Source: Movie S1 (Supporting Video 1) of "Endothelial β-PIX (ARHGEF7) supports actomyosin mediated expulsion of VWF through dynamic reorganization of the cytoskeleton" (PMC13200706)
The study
The authors use cultured human umbilical vein endothelial cells (HUVEC) to test what β-PIX, an activator of the small GTPases Cdc42 and Rac that also binds the kinase PAK2, does in the actin cytoskeleton and in secretion of von Willebrand factor. They deplete β-PIX with siRNA or express mutant forms of it.

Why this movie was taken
It is the control for a matching movie of β-PIX-depleted cells. HUVEC received two rounds of control siRNA against luciferase, which leaves β-PIX in place; Lifeact-GFP, a probe for filamentous actin (green), was added in the second round. Cells were stimulated with 100 ng/ml PMA, an activator of protein kinase C, before imaging by spinning disk confocal microscopy. Single panel, 69 frames; the printed clock runs from 00:00 to 04:49, apparently min:s, so about 4 s per frame. It is not stated how long after PMA addition 00:00 falls. Scale bar 10 µm.

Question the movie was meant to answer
How is actin arranged in control cells after PMA, and does that arrangement change over time, and where in the cells?

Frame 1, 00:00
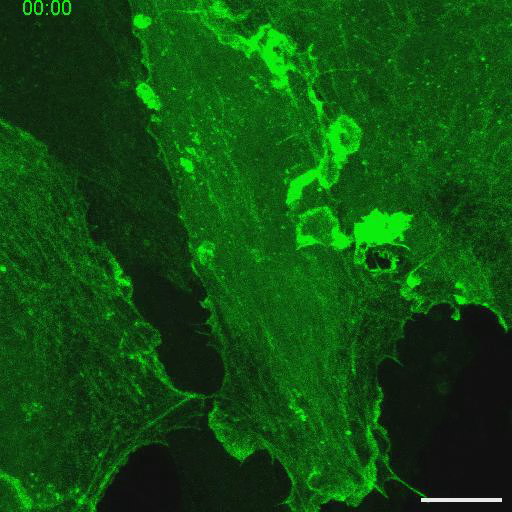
These are human endothelial cells, which in a vessel form a one-cell-thick barrier and store von Willebrand factor in Weibel-Palade bodies for release on demand. Their actin is shared among contractile stress fibres, the cortex that supports cell-cell junctions, and branched networks that push out lamellipodia and ruffles, the last typically driven by Rac and Cdc42. PMA activates protein kinase C, which in endothelial cells is known both to trigger secretion and to remodel actin. β-PIX is present here, so this movie shows the response that depletion will be compared against.

Already in this first frame, Lifeact-GFP shows F-actin to be very unevenly distributed. The strongest accumulations line the contact between two neighbouring cells as dense patches, sheets and hollow rings several micrometres across, probably ruffles or junctional lamellipodia; one beside a small dark opening may border a gap between the cells. The cell bodies hold only fine, faint, roughly parallel fibres and scattered puncta. Free edges carry small ruffles, a broad lamella and thin spikes or retraction fibres, with concave arcs between attachment points. The dim neighbour probably expresses less probe. Without a pre-PMA frame, I cannot say which structures PMA induced, and one still cannot show whether they are turning over.

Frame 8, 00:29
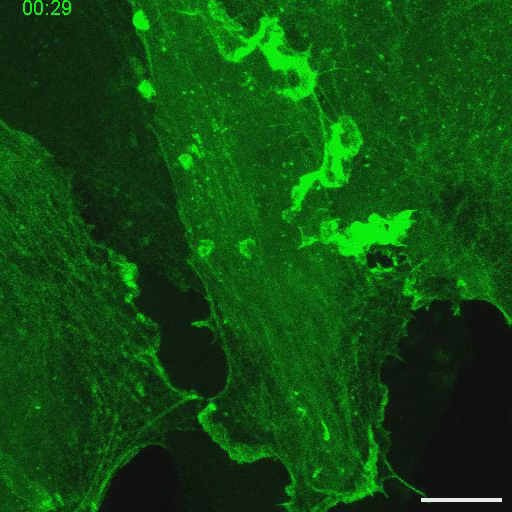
The cells are rebuilding their peripheral actin within seconds while the interior fibres hardly change, so the dense structures at the contact are active networks, not static deposits. Along that contact, a hollow ring about 5 µm wide loses its upper rim by about 00:17 and shrinks to a spiky remnant. The mass beside the gap spreads along the contact toward that remnant rather than across the opening, whose dark area roughly doubles to about 2 µm² as the actin strands within it thin. The upper patch lengthens and curls into a hook. Such assembly next to disassembly fits ruffling driven by branched actin, probably downstream of Rac, though folding membrane moving through the optical section could contribute.

Free edges are also active: one lamella reshapes into a thick marginal band, probably a ruffle, and a small protrusion broadens, then narrows to a spike. Inside the central cell, a faint spot becomes an open ring about 2 µm across. It could be a small dorsal ruffle, macropinocytic cup, podosome cluster or actin around a fused Weibel-Palade body; Lifeact alone cannot distinguish these.

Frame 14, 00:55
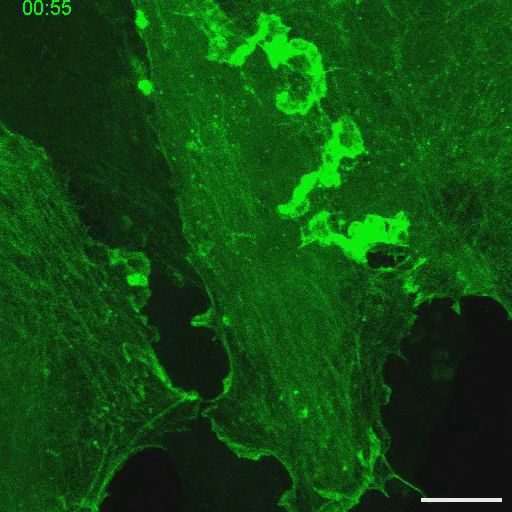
Actin along the contact keeps growing outward while small structures on the cell body disassemble, so the response is local assembly and loss rather than a uniform gain. The upper hook expands steadily over these 26 seconds into a nearly closed loop about 6 by 9 µm, its outer edge advancing roughly 2 µm and its tip curling inward. This fits a broad ruffle or junctional lamellipodium fed by branched actin. The lower masses open into lobes, and the adjacent gap loses the actin strands that crossed it and widens to a little over 3 µm².

In the central cell, two rings about 2 µm across widen slightly, break up and are almost gone by 00:55; a nearby cluster dims sooner. A lifetime under about a minute makes stable podosomes less likely, and opening without constriction gives no support for an actin coat squeezing a fused Weibel-Palade body. Transient dorsal ruffles or cups are probably the better explanation.

At free edges, one ruffle opens into a loop while the thick lamellar band thins to a narrow rim. Interior fibres persist.

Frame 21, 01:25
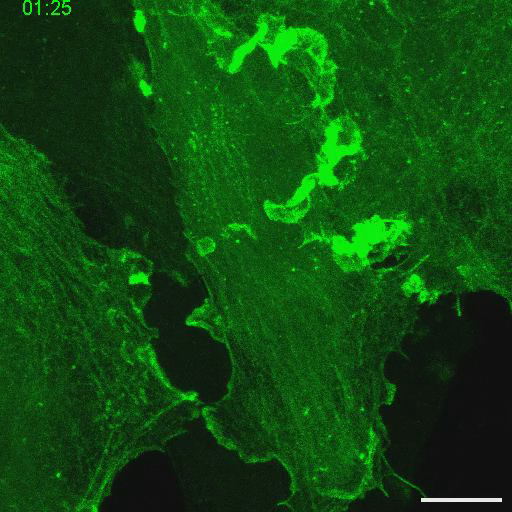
The contact zone keeps redistributing actin, and the gap beside it is now narrowing. The upper loop loses its inward-curled tip between about 00:59 and 01:16, while its outer arm persists and moves roughly 1 µm farther out. The earlier curling was therefore a transient phase of the ruffle, not ring closure. The next mass spreads a crescent-shaped foot at its lower end. Beside the gap, one lobe collapses into spiky strands as the neighbouring mass pushes out a fresh lobe, and the opening stays nearly 3 µm long but becomes thinner, losing about half its dark area. Actin-driven junctional lamellipodia are known to close endothelial gaps (PMC7815704), so this may be repair, though membrane simply overlapping the hole would look similar.

In the central cell, a ring about 2.5 µm across forms again at the site of an earlier one, and a nearby arc grows from remains of the second, so small dorsal ruffles or cups are restarting at the same places. Both are clear by about 01:08. At its free edge, a spike widens into an actin-rimmed lamellipodium. Interior fibres remain largely in place.

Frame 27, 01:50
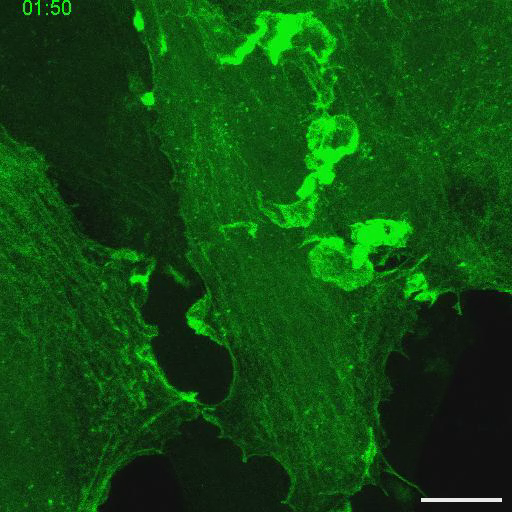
Actin at the contact keeps moving between neighbouring sites, with the fastest growth now beside the gap. There a compact lobe spreads into a rounded sheet roughly 7 by 5 µm, its front advancing about 2-3 µm over the central cell body in 25 s. That speed fits lamellipodial or ruffle extension driven by branched actin. The sheet heads away from the gap, which stays open with strands across it, so the case for repair weakens.

Elsewhere along the contact, the upper loop's lower arm thins to a loose mesh while its opposite arm lengthens. The middle mass loses one small ring as another rounds up to about 6 µm.

The central cell's re-formed ring shrinks and collapses by about 01:42, some 40 s after it reappeared, while the adjacent arc persists. Unlike the earlier rings, this one becomes smaller before it is lost, as a closing cup, a collapsing ruffle or an actin coat around a fused Weibel-Palade body might. PMA is known to recruit contractile actomyosin rings at such fusion sites (PMC6166140), but the cargo is not labelled here. The lower free-edge rim thins into spikes; interior fibres persist.

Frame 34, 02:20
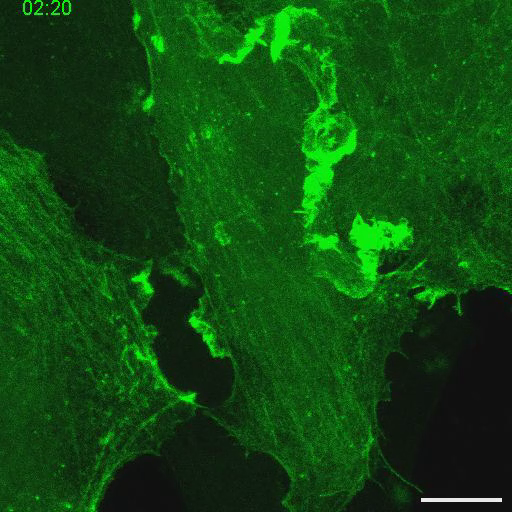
The sheet beside the gap now switches from growth to disassembly. Its front gains only about another 1 µm, while F-actin thins from the far side and interior, leaving mainly a curved rim by 02:20. Assembly probably persists briefly at the edge as older branched filaments are severed and recycled behind it, although the sheet lifting out of the optical section could look similar. The gap stays open, and a second small opening appears at about 02:11-02:16, some 4 µm nearer the free edge beside a compact marginal ruffle. The contact is therefore loosening at one place while showing no clear repair at the other.

Farther along the contact, the crescent foot thins, breaks up and is gone by about 02:11, leaving a spike, while its parent mass thickens into a dense column. The 6 µm ring acquires an inner mesh, and the upper loop's outer arm frays.

In the central cell, the long-lived arc expands into a bracket about 5 µm wide, then splits; one end fades and the other becomes a small ring. Splitting and widening suit a dorsal ruffle better than an actin coat on one fused granule. Interior fibres persist.

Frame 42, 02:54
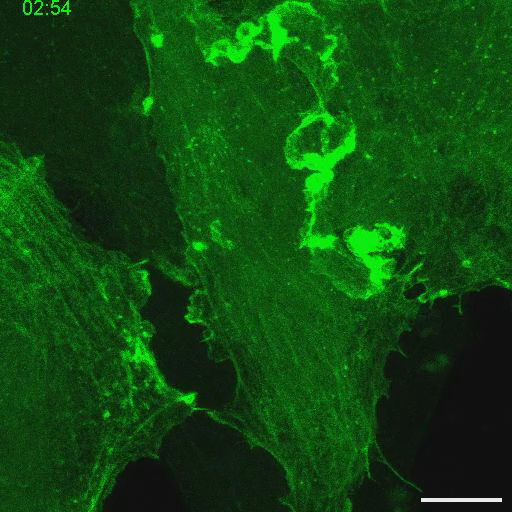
The contact-zone networks are opening outward while emptying behind their fronts, so F-actin is again being moved around locally rather than accumulating. The 6 µm ring widens to about 8.5 µm as one rim steadily advances about 2 µm over the central cell; its inner mesh clears to a strand and the column beneath it thins to a thread. This fits branched assembly at the ruffle's edge with disassembly behind, perhaps sharing a limited pool of actin monomers and Arp2/3. Farther along, the hook's ribbon resolves into small rings, while the upper loop's outer arm breaks up.

The sheet beside the gap has stalled and its rim dims, but its stalk spreads a new lobe over the opening, which narrows to a sliver. This could be partial resealing or only overlap. Meanwhile the second opening, nearer the free edge, grows to about 2 µm².

At the facing free edge, the dense ruffle opens into thin-rimmed loops, while the opposite cell gains actin in its margin. The small dorsal ring opens and fragments without constricting, further favouring a ruffle, and a compact actin spot builds where the earlier recurrent ring had been; interior fibres persist.

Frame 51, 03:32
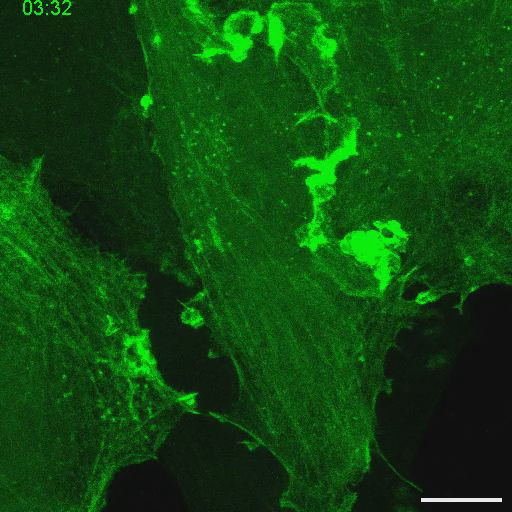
The contact-zone ruffles now switch from spreading to retracting, and they lose F-actin unevenly. The 8.5 µm ring loses the rim that had been advancing over the central cell between about 02:58 and 03:07, leaving a thin arc and a dense, antler-like base. A loss this fast fits filament severing once edge assembly stops, though a rim folding out of the optical section would look similar.

Nearby, the column below the ring rethickens and forms a small ring about 2 µm across, while the mass beside the gap fills into a dense block as its far curved rim fades. Farther along the contact, small rings give way to one larger loop. New ruffles therefore start from persistent actin-rich bases, probably sites of lasting Rac activation. After widening briefly near 03:20, the original gap disappears beside the block by about 03:28, sealed or merely covered. The second opening enlarges to about 3 µm², so the contact is not closing as a whole.

The central cell's free-edge loop compacts into a knot, and its dorsal bracket fades to short streaks. Most interior fibres persist, with a faint diagonal one becoming clearer, by assembly or a slight focus change.

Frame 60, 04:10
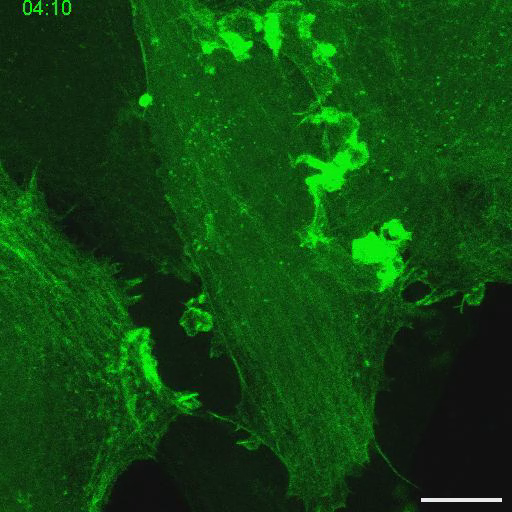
The facing cell now pulls its upper margin back faster, while the contact ruffles re-form from their surviving bases. Its margin withdraws about 1-2 µm in 38 s, leaving spikes that are probably retraction fibres. Its clearer actin bundles move inward with the edge, which suggests the cortex and bundles retract together, perhaps by contraction or loss of adhesion; a focus change alone would not shift them.

At the contact, the antler-like mass swells along its outer arm from about 03:41, and the bulge opens into a ring about 3 µm across. The regrowth lies mainly over the neighbour, opposite the rim that collapsed, while the small ring beneath the mass disappears. Local Rac and Arp2/3 activity probably shifted sides, though refolding membrane could contribute.

The dense block withdraws its front by about 1.5 µm, exposing a thin dark sliver near the original gap, so its disappearance was probably partly overlap. The second opening rounds out to about 5 µm².

In the central cell, a faint, round ring about 1 µm across appears at about 03:49 and persists; it could be a vesicle such as a macropinosome, or actin around a fused Weibel-Palade body. Interior fibres largely persist.

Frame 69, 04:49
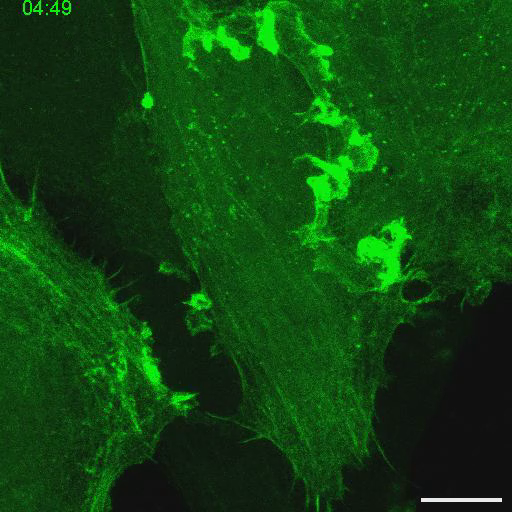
The contact ruffles keep relocating actin from the same surviving bases, with growth still favouring the neighbour's side. The antler-like mass pushes its outer ring about 1 µm farther over the neighbour, and the ring's hollow fills with a fine mesh, while the strand joining it to the old arc thins. This fits continued branched assembly, or a tilting ruffle entering the optical section. The dense block hollows and loses F-actin. The second opening stays open at a nearly constant 5 µm², and only a thin dark sliver marks the original gap, so resealing there is uncertain.

At free edges, the central cell's loop fades as a brighter knot builds next to it. The facing cell loses its upper ruffle loop, small curls appear behind its margin, and its edge retreats another 1-3 µm, exposing longer, thinner spikes that support retraction fibres. The central cell's 1 µm ring brightens and briefly fills in near 04:32-04:40, then reopens; a lifetime of about a minute without lasting closure does not identify it. Most interior fibres there persist.

Across the recording, fast turnover is concentrated at contacts and free margins. That PMA or β-PIX drives it remains an inference, because this control movie has no unstimulated or depleted comparison.

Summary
Endothelial cells remodel actin by assembling branched networks at their edges while bundles, which turn over more slowly, hold the cell body. In these control cells, fast turnover stayed at the contact and free margins. Contact ruffles grew into loops and rings (00:00–00:55), spread beside the gap (01:25–02:20), opened outward (to 02:54), collapsed (by 03:32) and regrew from surviving bases (04:10–04:49). The speed fits branched assembly and severing, probably driven by Rac, though membrane folding through the optical section contributes an unknown share. Small dorsal rings formed and vanished, often within about a minute, and one spot in the central cell hosted actin three times; none could be identified as secretory. The central cell's fine fibres largely persisted while its lower lamella shrank to thin, concave margins. The facing cell pulled back several micrometres, fastest after about 03:25, leaving spikes as its bundles moved inward and became clearer. The original gap dwindled to a sliver while a second opening appeared near the free edge at about 02:11 and grew to about 5 µm².

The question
The movie answers the question partly. It clearly shows where actin is and that it changes: dense ruffles, loops and patches line the cell contact, smaller ruffles and spikes occupy free edges, and fine parallel fibres with puncta fill the interior (00:00). Comparing 00:00, 00:55, 02:20, 03:32 and 04:49 shows continual rearrangement at contacts and margins, with mostly stable fibres in the central cell and clearer bundles in the facing cell late on. It does not show a uniform gain in F-actin; the brightest regions look saturated and the whole field dims slightly, so totals cannot be judged. There are no frames before PMA, and local lamellipodia also occur in confluent endothelial cells without stimulation (PMC4320108), so PMA's contribution cannot be assigned. The companion movie of depleted cells shows long, straight stress fibres, yet small ruffles still cycle at its free edges. One field each, with different cell crowding, cannot assign β-PIX's contribution.

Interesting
Contact ruffles collapse but regrow from the same bases, with growth shifting toward the neighbour (03:32–04:49). These bases could be lasting Rac or Arp2/3 sites. Confidence is moderate for recurrence, low for mechanism. Image a Rac biosensor with VE-cadherin, label each cell's membrane differently to assign ruffles, and inhibit Arp2/3 acutely.

The facing cell's upper margin retracts roughly 3–7 µm, depending on position, and its bundles travel inward with it (00:00 to 04:49, mostly late). This could reflect rising myosin contractility alongside loss of adhesion. Retraction is fairly certain; contraction is a guess, since focus could still brighten fibres. Image myosin light chain and paxillin in z-stacks, with and without ROCK inhibition.

The original gap, about 3.4 µm² at its widest near 00:50, is no longer evident by about 03:28, beside actin-rich ruffles; a thin sliver returns when they withdraw, while the second opening stays open. Cells may partly seal one gap as another forms, as junctional lamellipodia can do (PMC7815704), or membrane may only cover the first. Confidence is low. VE-cadherin with membrane labels in z-stacks, or a matrix-based leak assay, would distinguish these.

